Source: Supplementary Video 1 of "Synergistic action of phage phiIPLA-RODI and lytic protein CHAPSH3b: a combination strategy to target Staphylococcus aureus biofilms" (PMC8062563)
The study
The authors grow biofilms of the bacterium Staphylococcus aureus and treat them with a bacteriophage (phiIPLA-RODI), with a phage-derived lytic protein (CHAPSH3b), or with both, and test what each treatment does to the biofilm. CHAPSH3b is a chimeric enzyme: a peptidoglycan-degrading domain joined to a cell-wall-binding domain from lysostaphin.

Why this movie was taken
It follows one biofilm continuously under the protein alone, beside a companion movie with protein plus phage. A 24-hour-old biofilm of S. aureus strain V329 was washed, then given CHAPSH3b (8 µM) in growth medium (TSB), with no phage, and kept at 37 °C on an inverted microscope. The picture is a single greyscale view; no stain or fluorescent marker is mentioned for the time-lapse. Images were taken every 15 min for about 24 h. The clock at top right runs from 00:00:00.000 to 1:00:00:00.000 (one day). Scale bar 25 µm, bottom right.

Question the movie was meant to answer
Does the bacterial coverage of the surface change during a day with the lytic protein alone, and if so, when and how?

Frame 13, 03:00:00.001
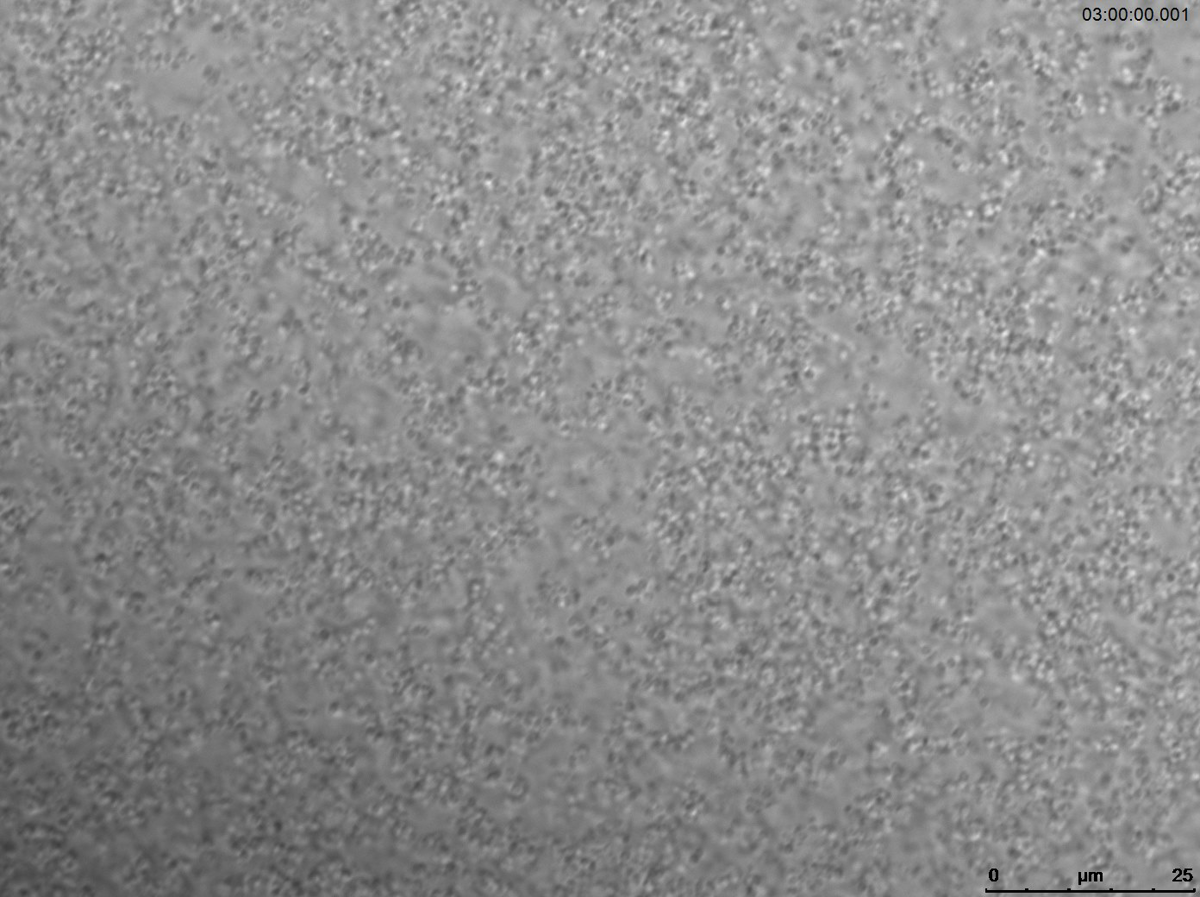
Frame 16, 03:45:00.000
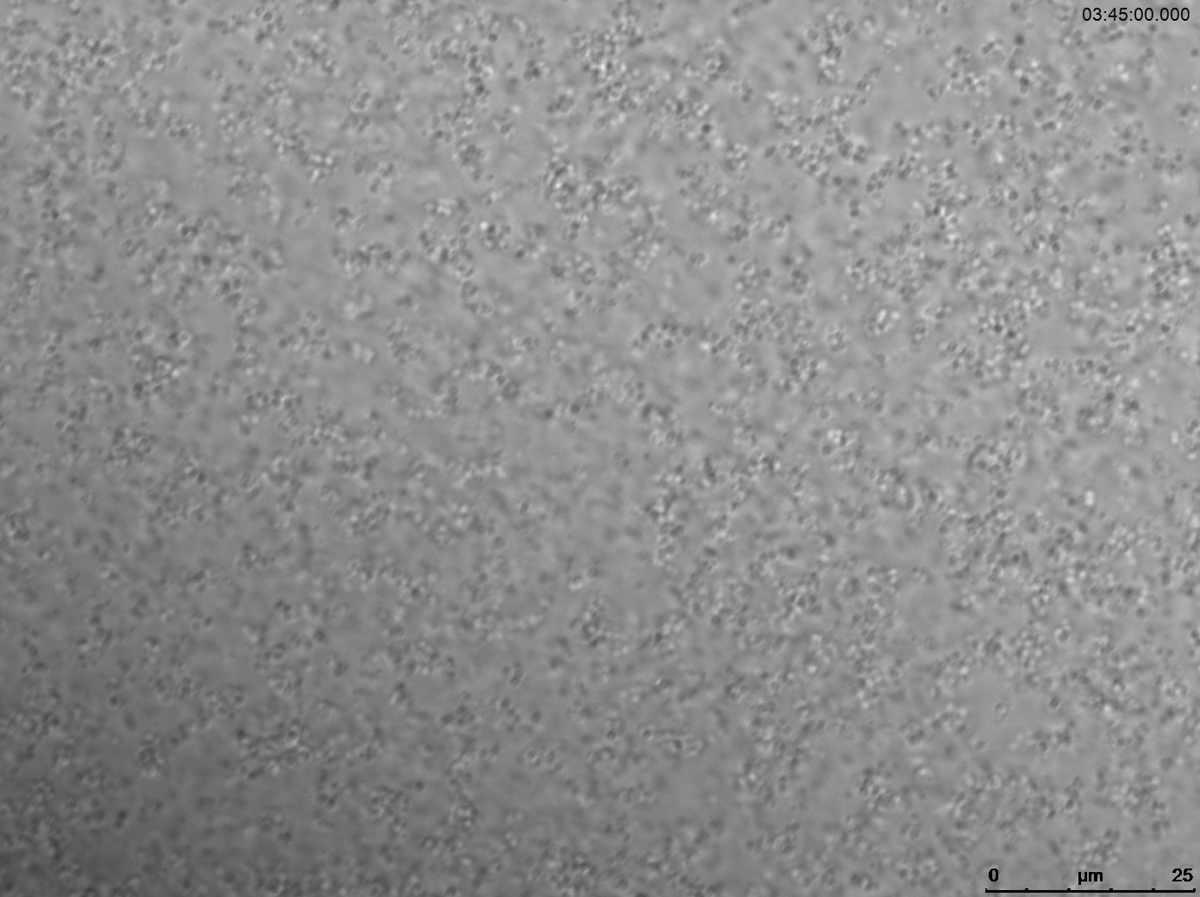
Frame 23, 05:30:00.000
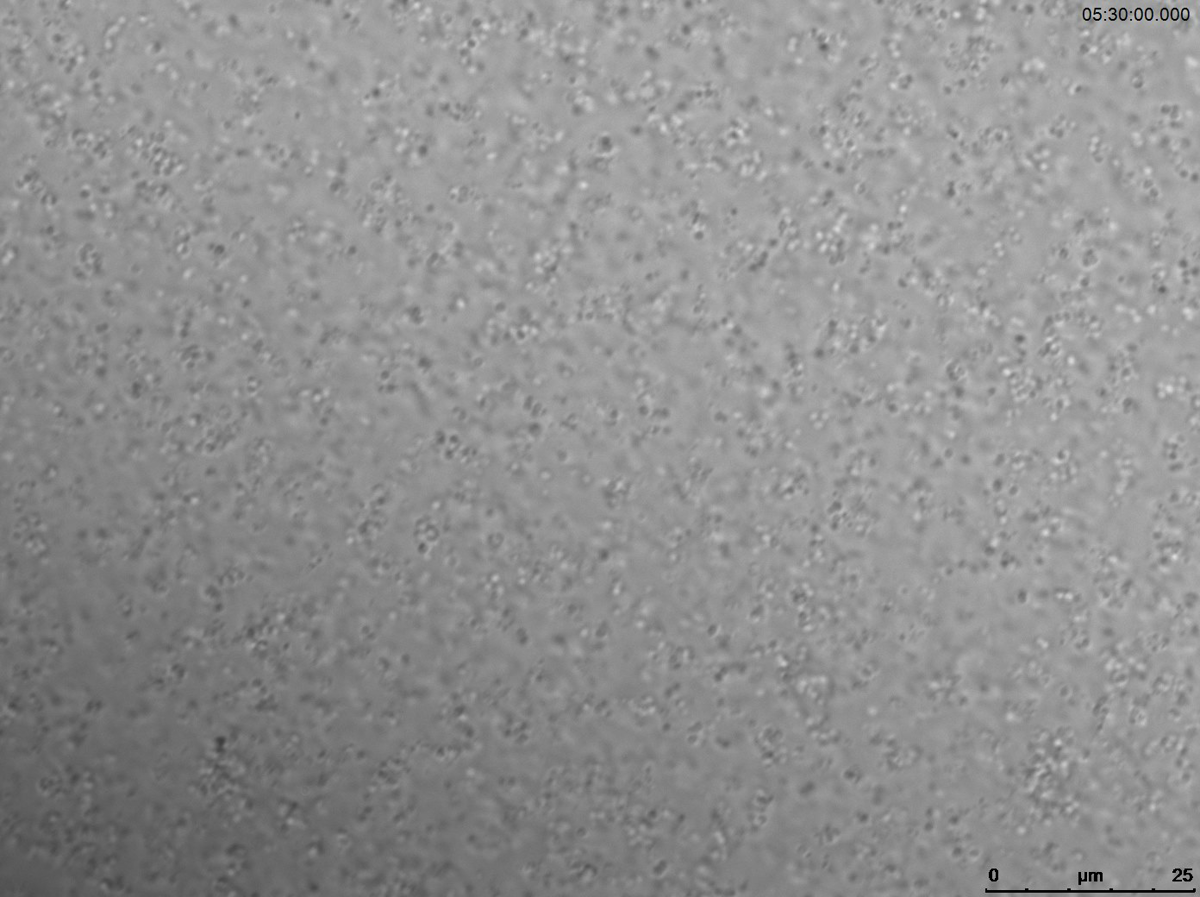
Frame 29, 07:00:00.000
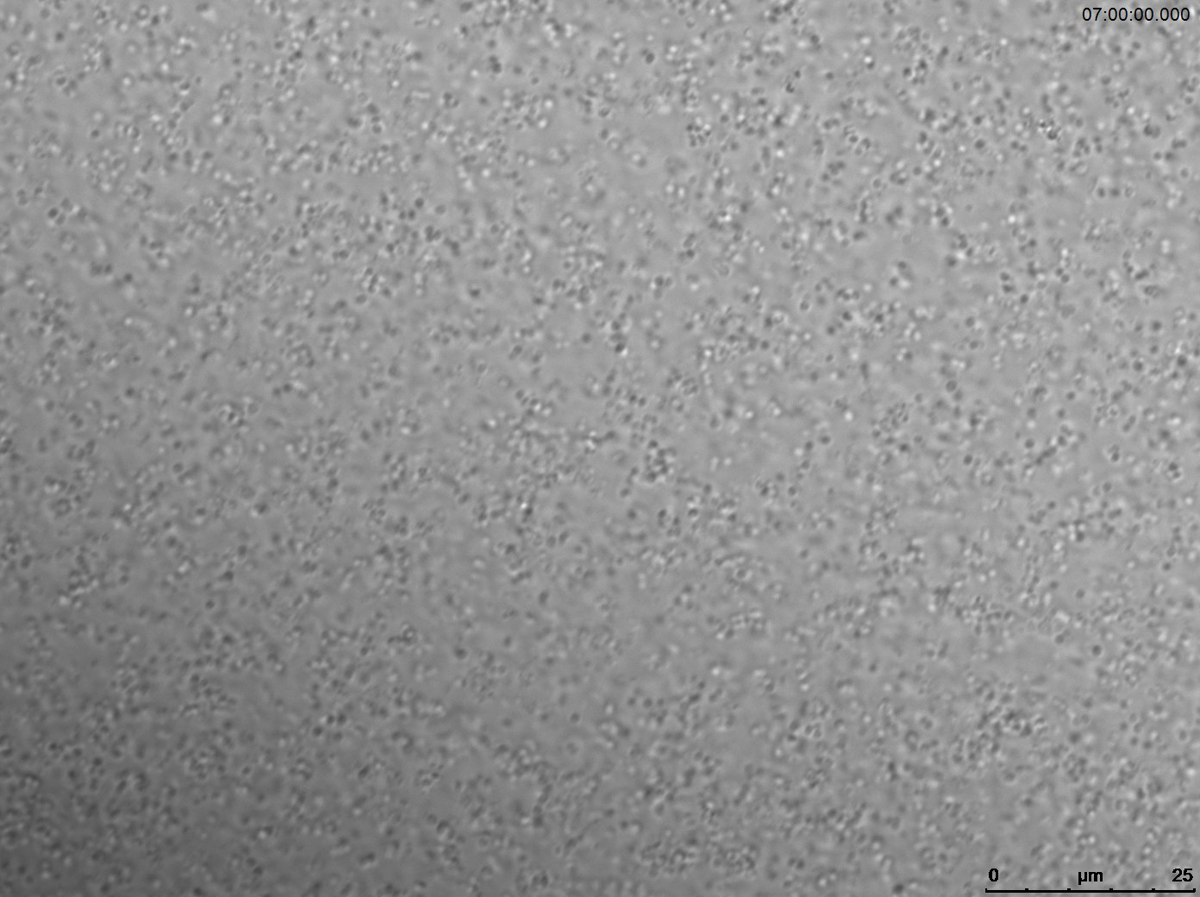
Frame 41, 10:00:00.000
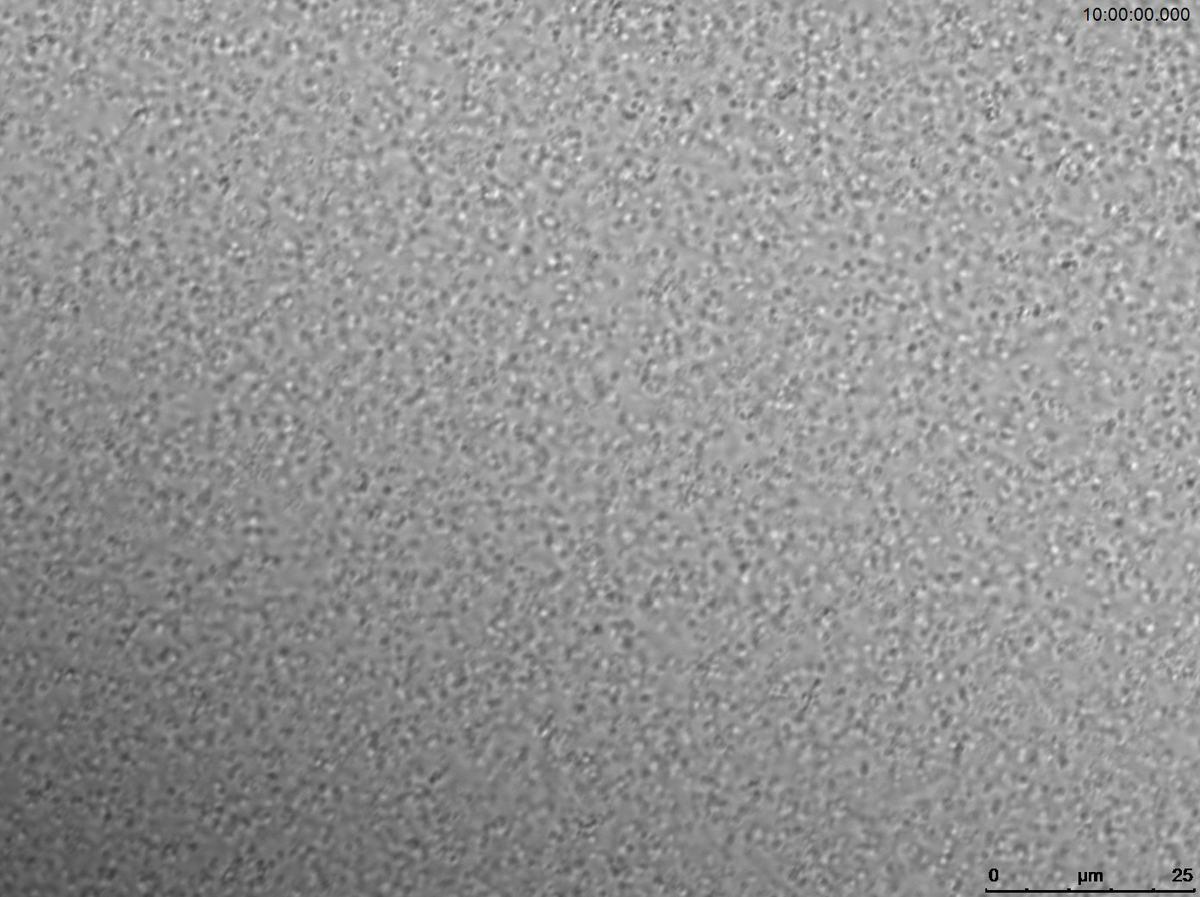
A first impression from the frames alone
Recovery without colonies: cover returns evenly as single, mobile cocci rather than as growing clusters. Frames: from about 5.5 to 10 h, coccus-like bodies increase everywhere at a similar pace. Clumps seen at 4-6 h do not enlarge in place, and by 7-8 h almost no pattern repeats over 15 min. Established: S. aureus is non-motile, V329 is a strongly aggregating Bap producer, and Bap is covalently anchored to peptidoglycan, so survivors would be expected to found fixed microcolonies. Inference: the regrown population has lost cell-cell and cell-surface adhesion for hours. One candidate is that CHAPSH3b, by cutting peptidoglycan, sheds wall-anchored Bap, so sublethal enzyme would disperse cells without killing them. Sublethal phage lytic proteins have also been reported to lower autolysin gene expression and biofilm formation. A simpler rival is that planktonic survivors multiply in the medium and settle evenly.

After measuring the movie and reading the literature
Bacteria refilling after lysin keep changing place
In the one movie with lytic protein alone, the bacteria that refill the view are almost completely rearranged every 15 minutes between about 7 and 10 hours, so the regained cover is at first probably a layer of loose cells and not growing fixed colonies.

Limits first: this rests on one lysin-only movie and one field. There is no mock-treated movie, no rinse during regrowth and no faster imaging, so loose attachment is inferred and its cause is untested.

When the lytic protein has opened the V329 biofilm, the bacteria that refill the space do not sit like a biofilm. Cover falls to about half by 5.25 h and climbs to 0.93 by 10 h. The climb is even: 16 of 16 field blocks rise at similar rates (CV 0.12). Yet the picture replaces itself between frames. Correlation over 15 minutes drops from 0.85 early to 0.24 at 5.5 h and to background at 8 h. Holding 5% of the field still would have nearly tripled the value at 8 h, and a population doubling in place would give 0.5-0.7. Only 0-3 of 77 local blocks can be matched per frame pair at 7-9.25 h. Sharpness is steady and drift small.

The first reader's wording needs narrowing. At 5.5-6.5 h there are clumps beyond chance and a minority of the pattern is still fixed. The clean result is 7-10 h. Later the layer partly locks, to 0.25-0.29.

The protein + phage movie does not repeat the persistent turnover. Its pattern dips at minimum contrast, then freezes (correlation near 0.8, cover near 0.7). That shows the measure detects fixed layers, but the frozen material may be debris.

The simplest reading is loose cells, dividing on the floor or settling from the medium. The paper's washed assays fit partly: attached counts still fall at 7 h, and a rinsed 24 h image is sparse. Against this, they used other vessels, the authors ascribe the timing gap to the lysin stopping earlier, and attached counts do recover by 24 h.

Why the cells do not stick is unknown. Stripping of wall-anchored Bap has no measurement behind it. A known alternative comes from the same strain: Bap joins cells only in acid, and moving glucose-grown V329 to neutral broth abolished clumps and biofilm. Here the biofilm was grown with added glucose, rinsed at pH 7.4 and given fresh TSB. But the TSB-only control stayed dense and attached, so medium change can at most explain why new cells fail to bind.

The paper reports loss and regain of coverage; its stills cannot show turnover. What remains is a modest caution: in this movie, recovered coverage is not evidence of recovered biofilm.

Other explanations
1. Planktonic survivors multiply and settle evenly: a version of the above; about 0.5 as the main source of cells; settling and division at the floor cannot be separated in one plane.
2. Medium/pH: same strain, glucose-grown then put in neutral LB, lost clumps and biofilm reversibly (PMC4915627). For: biofilm here was grown in TSBg, rinsed at pH 7.4, given TSB, and locking rises late. Against: the paper's TSB-only control kept about 8 log CFU/cm2 attached and a dense layer, so exchange did not disperse the old biofilm; TSB usually contains some glucose (established knowledge); pH not measured. About 0.4 as the reason the new cells do not stick.
3. Enzyme sheds wall-anchored Bap from live cells (first reader's mechanism): no measurement for it; newly made wall after enzyme decay should carry new Bap. About 0.12.
4. Sublethal lysin lowers autolysin expression and adhesion, stated in the source introduction: untested here. About 0.15.
5. agr-type release on glucose loss (PMC2329812): shown in other strains in flow, untested in V329. About 0.1.
6. Fixed colonies with loss of correlation from focus, drift or cells out of plane: sharpness steady, drift small, in-focus cocci visible, a fixed layer as small as 5% of area would show. About 0.05 for 7-10 h; a small fixed minority before that is likely.
7. Attached cells that are released and re-bind within minutes: not separable at 15 min. About 0.1.

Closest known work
Nearest: PMC4915627 (passages opened). Same: strain V329, does not clump or hold a biofilm in fresh neutral medium, reversibly. Differs: bulk tubes and plates, no lysin, no time-lapse. Left as new: only the image-level description that cover regained after a lysin is initially an unfixed layer, in one field.
PMC7785521 (passages opened): Bap review, regulation by pH and calcium.
PMC2329812 (passages opened): agr-dependent detachment on glucose removal, other strain, flow.
PMC5573737 (passages opened) and PMC4159335 (passages opened): CHAP-SH3b and LysH5 on staphylococcal biofilms; the passages seen do not describe mobile regrowth.
PMC6960292, PMC12844980, PMC10731284 (abstract openings only): S. aureus exodus, regrowth or time-lapse without lysin.
No search hit described such turnover after a phage lytic protein; searches covered openly licensed PMC titles and abstracts only.

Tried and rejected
Whole-field drift and short-range raft motion: rejected at 7-9.25 h. Focus change: no shift seen. Fixed microcolony growth, by simulation: rejected for 7-9 h, not for a minority earlier. Persistent dense patches (coarse density maps): 15-min correlation falls from 0.66 at 4.75 h to 0.09 at 8 h. First pair-correlation test with a loose threshold: uninformative, replaced by stricter counts with a random null. A check stopped part-way on a script error; rerun as a check. Texture doubling time (2.26 h) is not used as a growth rate: overlap saturates it and old cells contribute at the start.

